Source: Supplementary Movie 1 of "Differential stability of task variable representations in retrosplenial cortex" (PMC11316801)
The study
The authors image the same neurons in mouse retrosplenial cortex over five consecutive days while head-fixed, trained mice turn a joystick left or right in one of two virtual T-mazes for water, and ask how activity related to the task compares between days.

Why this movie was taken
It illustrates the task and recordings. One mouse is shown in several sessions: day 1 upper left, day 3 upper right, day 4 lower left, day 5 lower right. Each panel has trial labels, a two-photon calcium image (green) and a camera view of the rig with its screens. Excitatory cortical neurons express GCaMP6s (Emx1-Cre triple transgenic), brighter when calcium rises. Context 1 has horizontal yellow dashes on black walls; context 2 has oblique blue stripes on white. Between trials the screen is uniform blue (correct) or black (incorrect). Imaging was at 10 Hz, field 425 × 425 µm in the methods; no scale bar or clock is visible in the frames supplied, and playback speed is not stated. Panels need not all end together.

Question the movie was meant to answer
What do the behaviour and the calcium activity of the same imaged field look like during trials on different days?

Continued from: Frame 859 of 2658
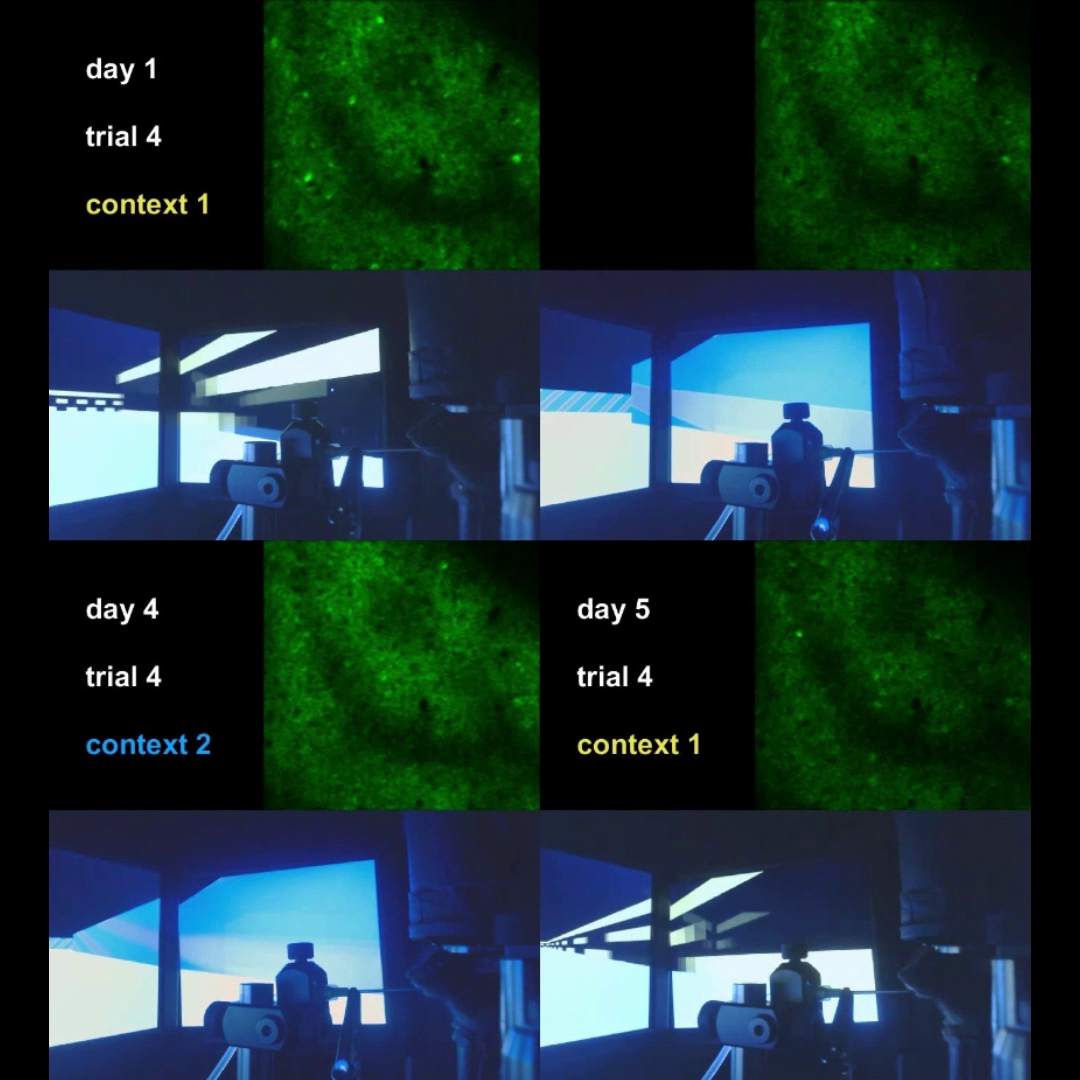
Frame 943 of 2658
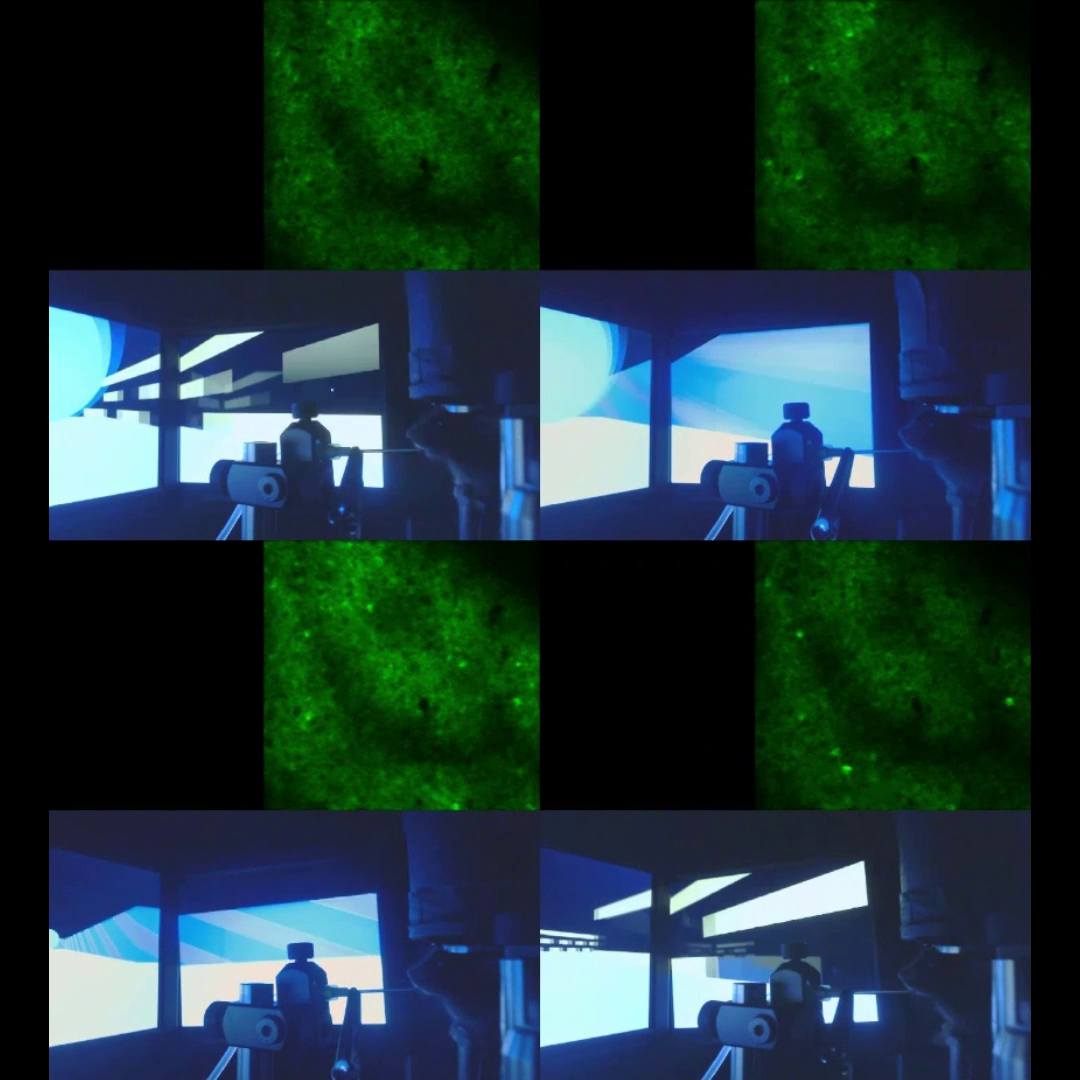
The mouse passes the junction and heads down a goal arm on days 1 and 3, with day 4 just behind. The end wall gives way to a new corridor with a sphere that grows as the mouse nears it. Day 5 is only now leaving the end of its corridor, and no session has reached an outcome.

The gap-side neuron follows the corridor phase again. On day 5 it brightens in the second half of the context 1 corridor and peaks at the end wall, somewhat later than on day 1, where its glow was centred on mid-corridor. Because the corridor always passes at the same rate, distance and time since trial start cannot be told apart here. On day 1 it and the other late-run cells have faded by the goal approach, before any outcome, so reward is not needed to quiet them. On day 4 the cell brightens a second time while the mouse waits at the end wall and begins its turn. Choice preparation or turning could explain that later episode.

Different cells, near the far edge from the gap, stand out on day 3. On day 5 a pair joins late in the corridor; one run cannot show whether either response is reliable.

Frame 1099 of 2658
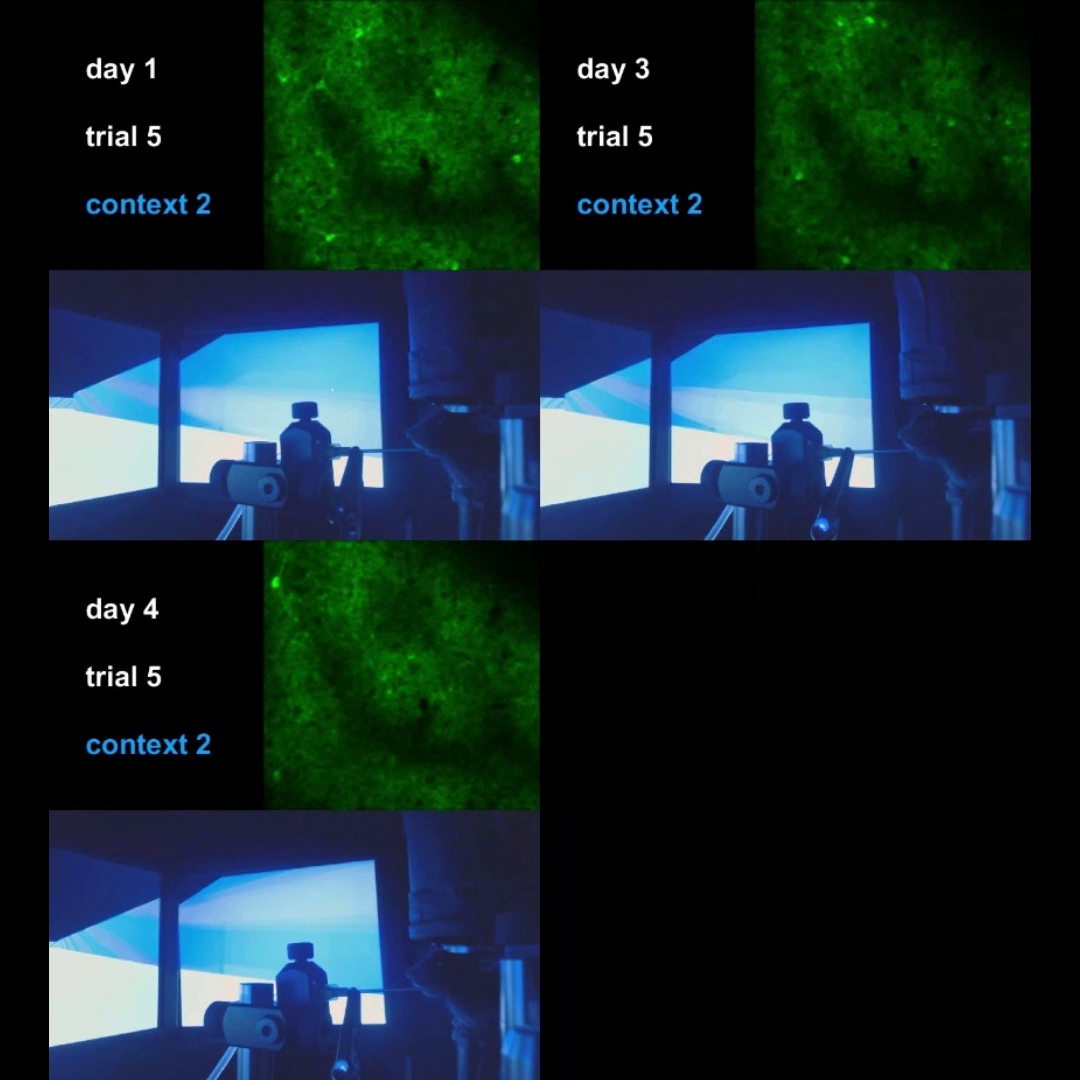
The mouse completes a fourth correct trial in all four sessions, with day 5 last to reach the outcome screen, and starts trial 5 in context 2 on days 1, 3 and 4. Day 5's blackout spans the calcium image and camera view together, so it is neither neural silence nor an error screen.

The day 5 late-corridor pair fades on the goal approach, so reward is not needed to end its activity. During the outcome, scattered cells brighten, but the mid-field cell seen at the trial 2 outcome stays dark. A cell near the bottom border does return: it was lit from the end of trial 1 into its outcome and is lit again now. Outcome activity thus recurs, but no single cell takes part every time. On day 4 a cell at the edge far from the gap rises late under the outcome screen and stays bright into trial 5, so its signal spans the changeover rather than marking trial start.

On day 1 the gap-side neuron is already bright as the context 2 corridor opens, earlier than in its previous run. This weakens my earlier link to the end-wall stage. The corridor passes at the same rate in both mazes, so speed is not the reason; context could shift its timing, but so could internal state.

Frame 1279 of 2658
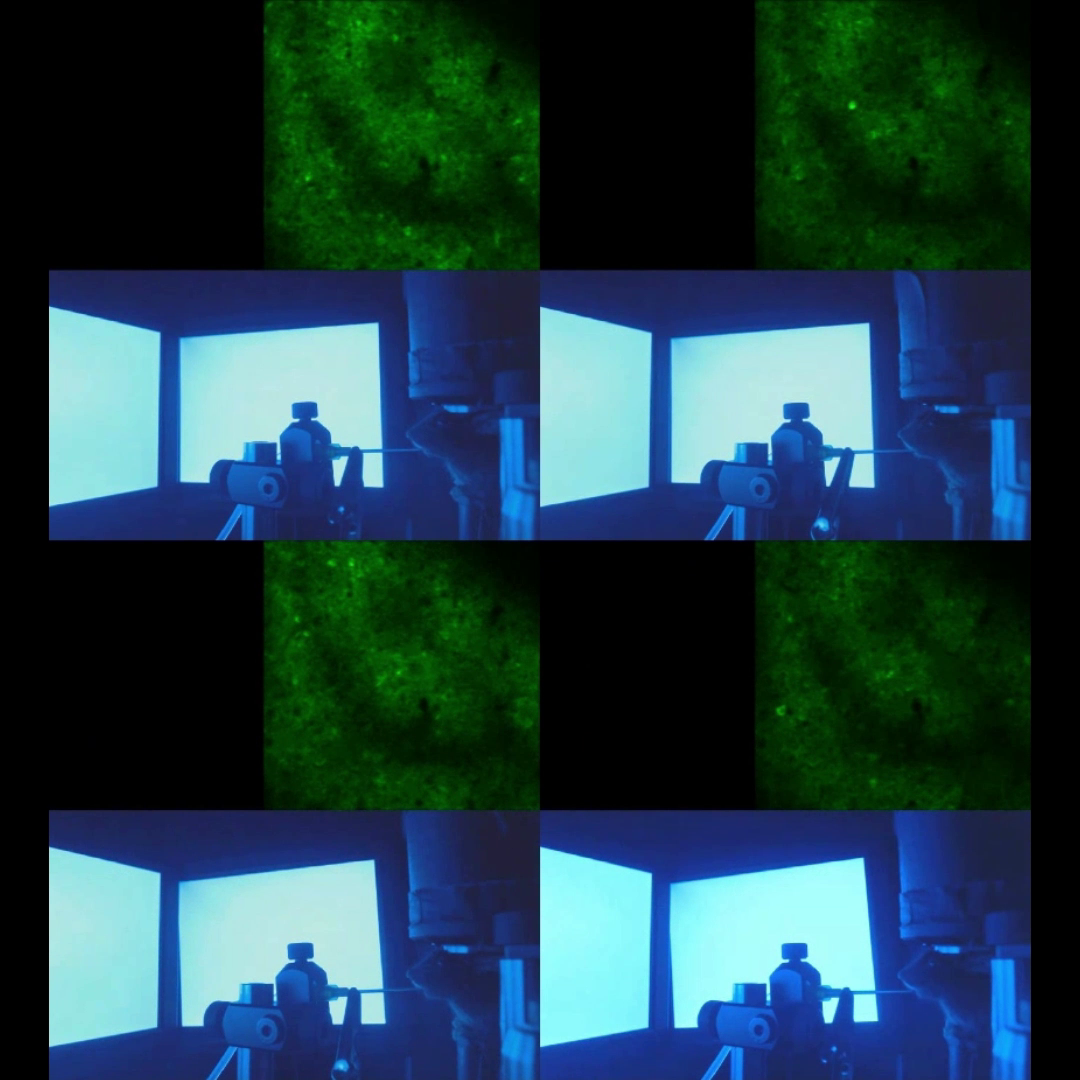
The mouse earns a fifth correct outcome in all four sessions, day 5 last, and the retrosplenial cells active during the run again give way to a different, sparse set. On day 1 the gap-side neuron and several cells bright early in corridor 2 are no longer prominent by the outcome, as are the pair near the top border on day 3.

On day 4 the far-edge cell, lit since the previous outcome, stays bright through the corridor and fades as the goal nears. It has not clearly returned under the new outcome screen, so its earlier rise may not be a consistent reward signal.

On days 1 and 3 a few cells brighten well after the screen changes, not at its onset. On day 3 one of them lies at the position of the mid-field cell that brightened during outcomes on days 1 and 5, so an intermittent delayed outcome response now appears on three days. Reward consumption, licking or waiting could drive it more readily than the screen change, though spontaneous firing remains possible. On day 5 cells toward the far edge brighten in turn from late corridor onward, and one is bright as the outcome appears, so activity there bridges goal approach and reward.

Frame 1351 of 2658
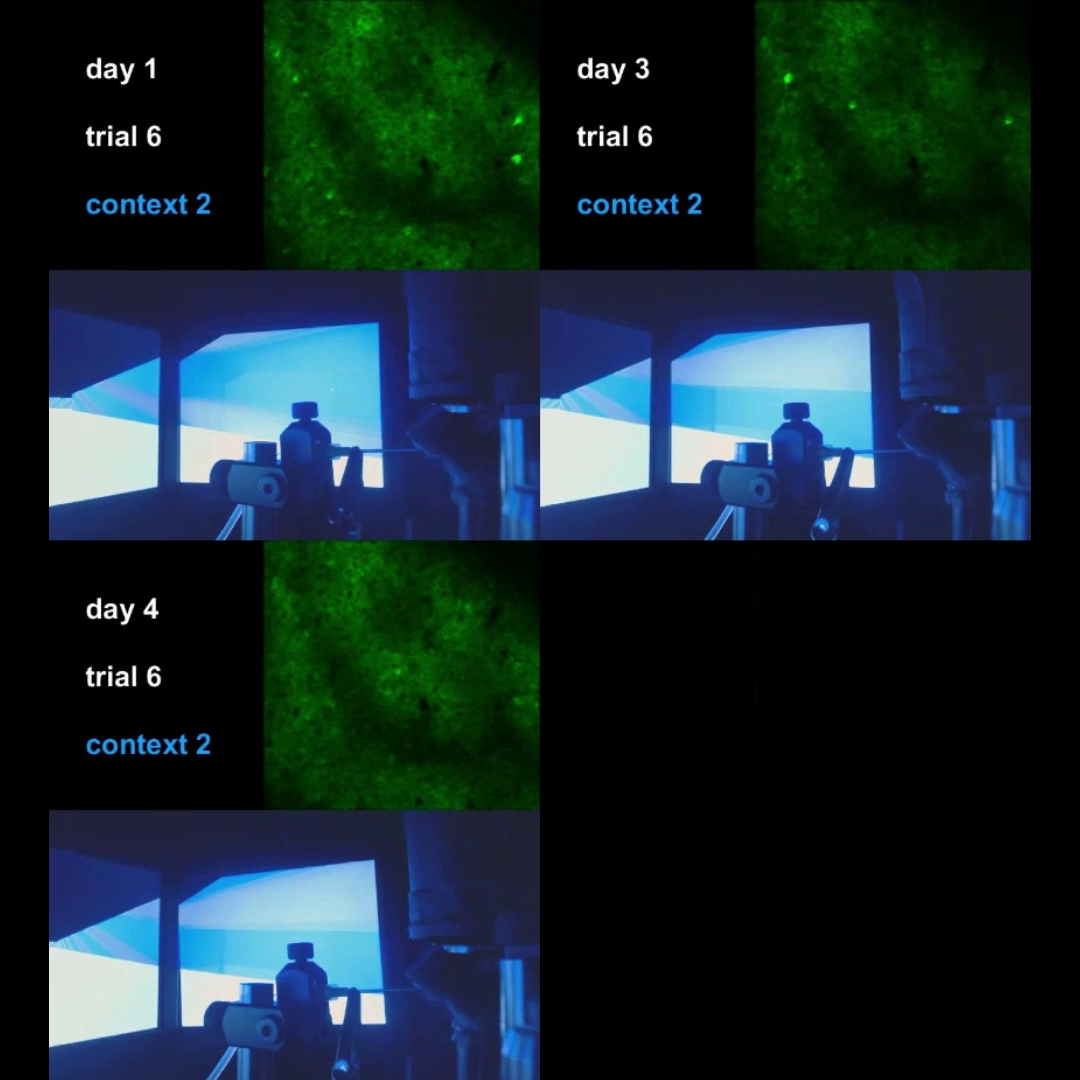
Retrosplenial activity keeps changing on day 5 while the correct-outcome screen stays constant. Cells toward the far edge from the gap are active first, then a mid-field neuron lights up strongly late in the outcome, just before the changeover blackout. Its position fits the earlier intermittent outcome cell. Since the image on the screen is not changing, reward consumption, licking, elapsed time or anticipation of the next trial are likelier drivers than the screen, though one ordered sequence could still be chance.

The mouse meanwhile begins trial 6 in context 2 on days 1, 3 and 4. On day 1 two neurons at the gap-side border brighten early in the corridor. The gap-side neuron was also bright early in trial 5, but its partner was not, so only one of them repeats, and it fired early in a context 1 run too. A cell matching that partner also glows on day 3, where a cell near the far edge comes on more strongly.

The day 3 cells active late in the previous outcome, including the mid-field one, carry on into the new corridor and fade there, so their activity is not confined to reward.

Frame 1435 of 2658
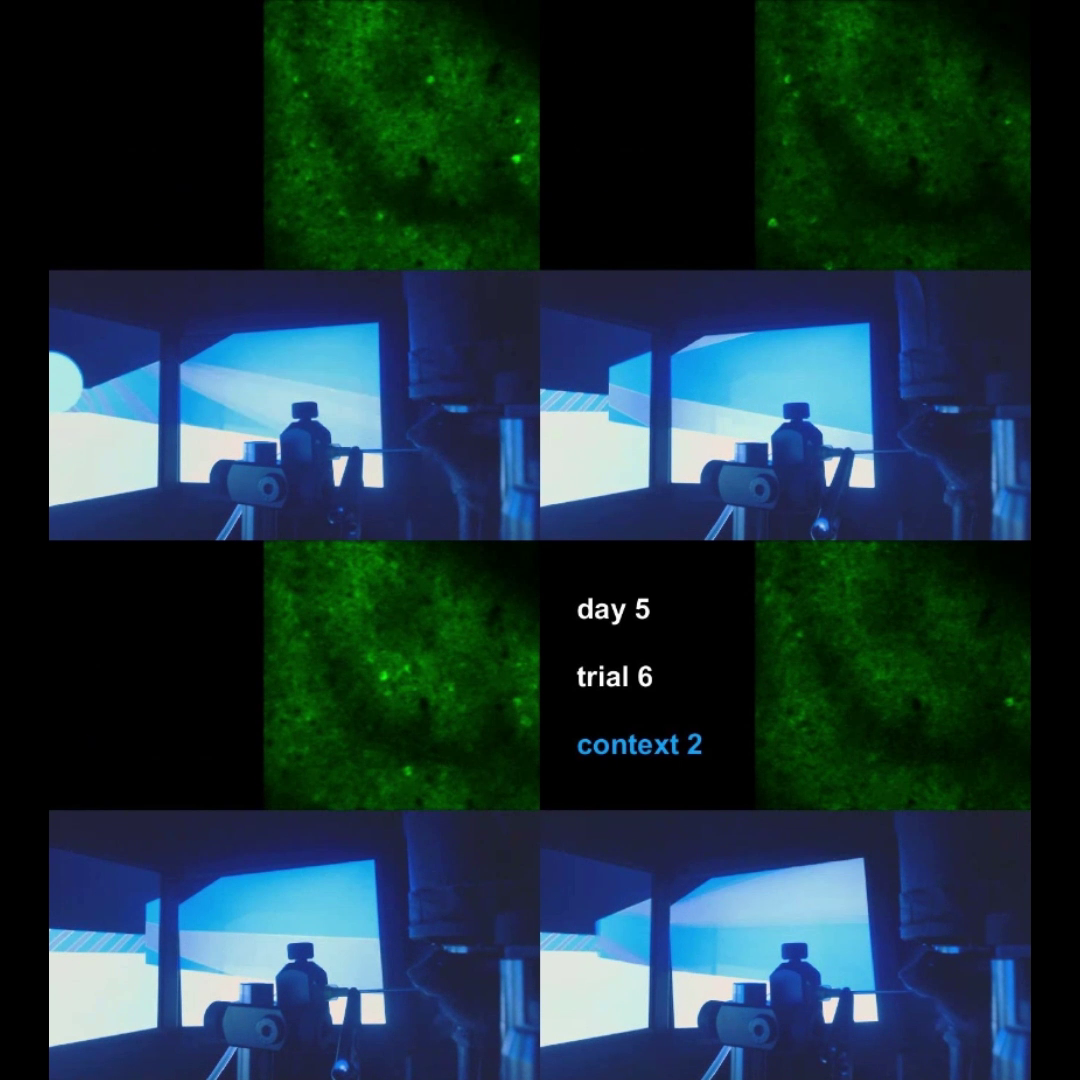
The retrosplenial network moves through its run-phase activity in context 2 on all four days, so context is matched for once. Day 1 is in the goal arm with the sphere in view; day 3 waits at the end wall, paw still, while days 4 and 5 are only just there.

The cell at the gap-side neuron's position is bright near the end wall on day 5 and moderately on day 4. On day 1 it is lit from early corridor into the goal arm, and on day 3 it is barely above rest. Late activity in context 2 argues against my suggestion that this maze shifts the cell earlier. The corridor passes at the same rate in every trial, so speed and visual flow cannot explain the spread either, which leaves trial-to-trial variability or internal state.

On day 4 a mid-field cluster brightens as the end wall appears, perhaps reflecting approach to the choice or turn preparation. On day 3 one far-edge cell fades and another lights up while the view barely changes and the mouse has not yet moved the joystick, so elapsed time, a forming decision or internal state may contribute, or spontaneous firing. Day 5's early-run cells fade within the corridor.

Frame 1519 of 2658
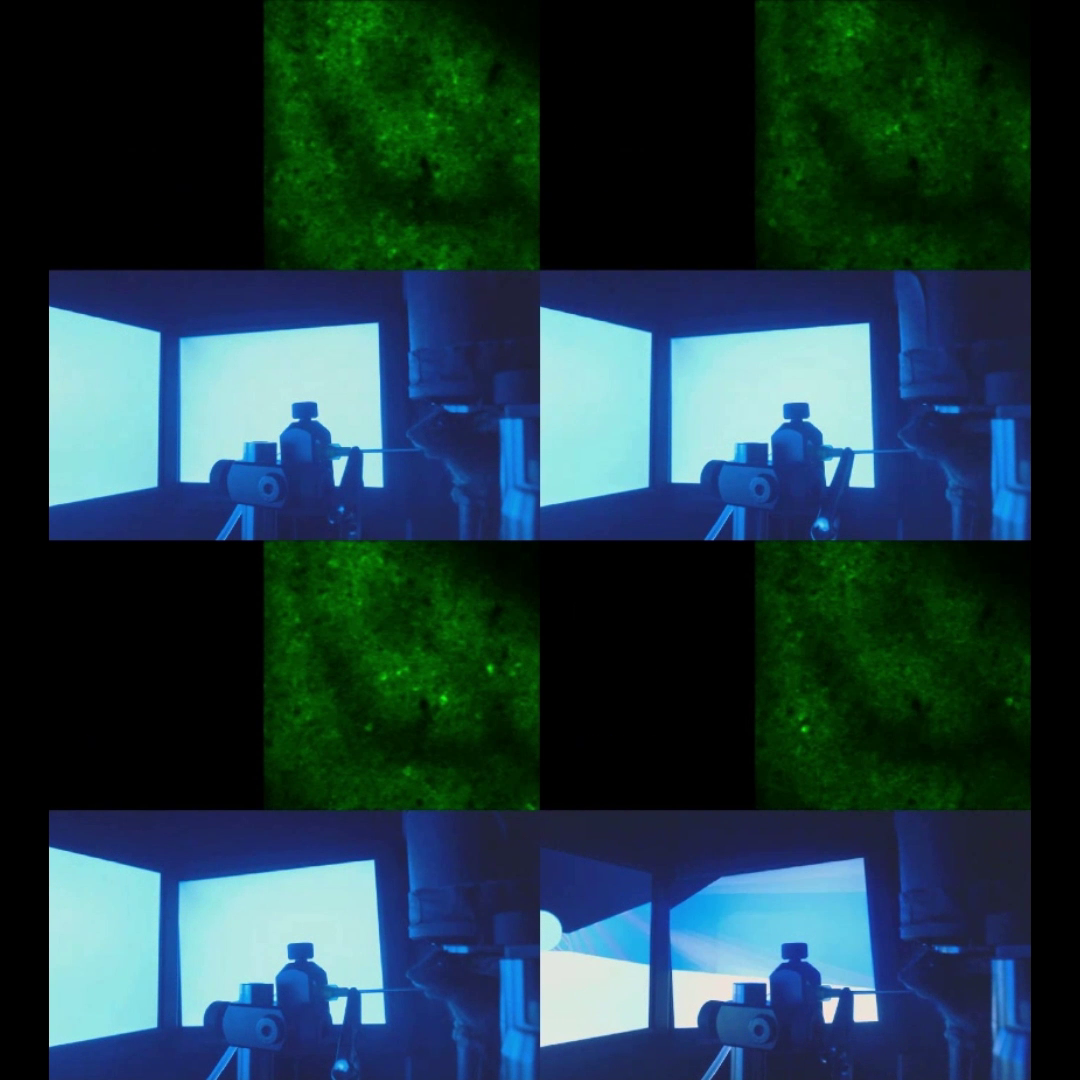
The mouse moves from choice point to goal in context 2, and different retrosplenial neurons are engaged at the turn than in the corridor. On day 3 its paw, still throughout the wait, swings as the view rotates and settles again in the arm. Days 1, 3 and 4 end on the correct-outcome screen, a sixth correct trial; day 5 is still in the goal arm. On day 5 a far-edge neuron is faint while the mouse lingers at the end wall, brightens around entry to the goal arm, and stays lit as the sphere nears. This timing suggests turning, the new view or goal approach, although one event cannot separate these.

On day 4 a cell between the gap and its nearest border brightens around the turn and stays lit into the outcome, when a cell right beside the gap also stands out. On day 3 cells near the top border and in mid-field likewise rise in the goal arm and are still bright at outcome onset. Slow GCaMP6s decay could carry some of these signals past the run, so they need not report reward.

The gap-side neuron fades before the outcome on day 4 and weakens on day 5, but on day 1 it stays strong until the screen changes and only then declines. Reward is therefore not needed to quiet it, yet its activity can last the whole approach.

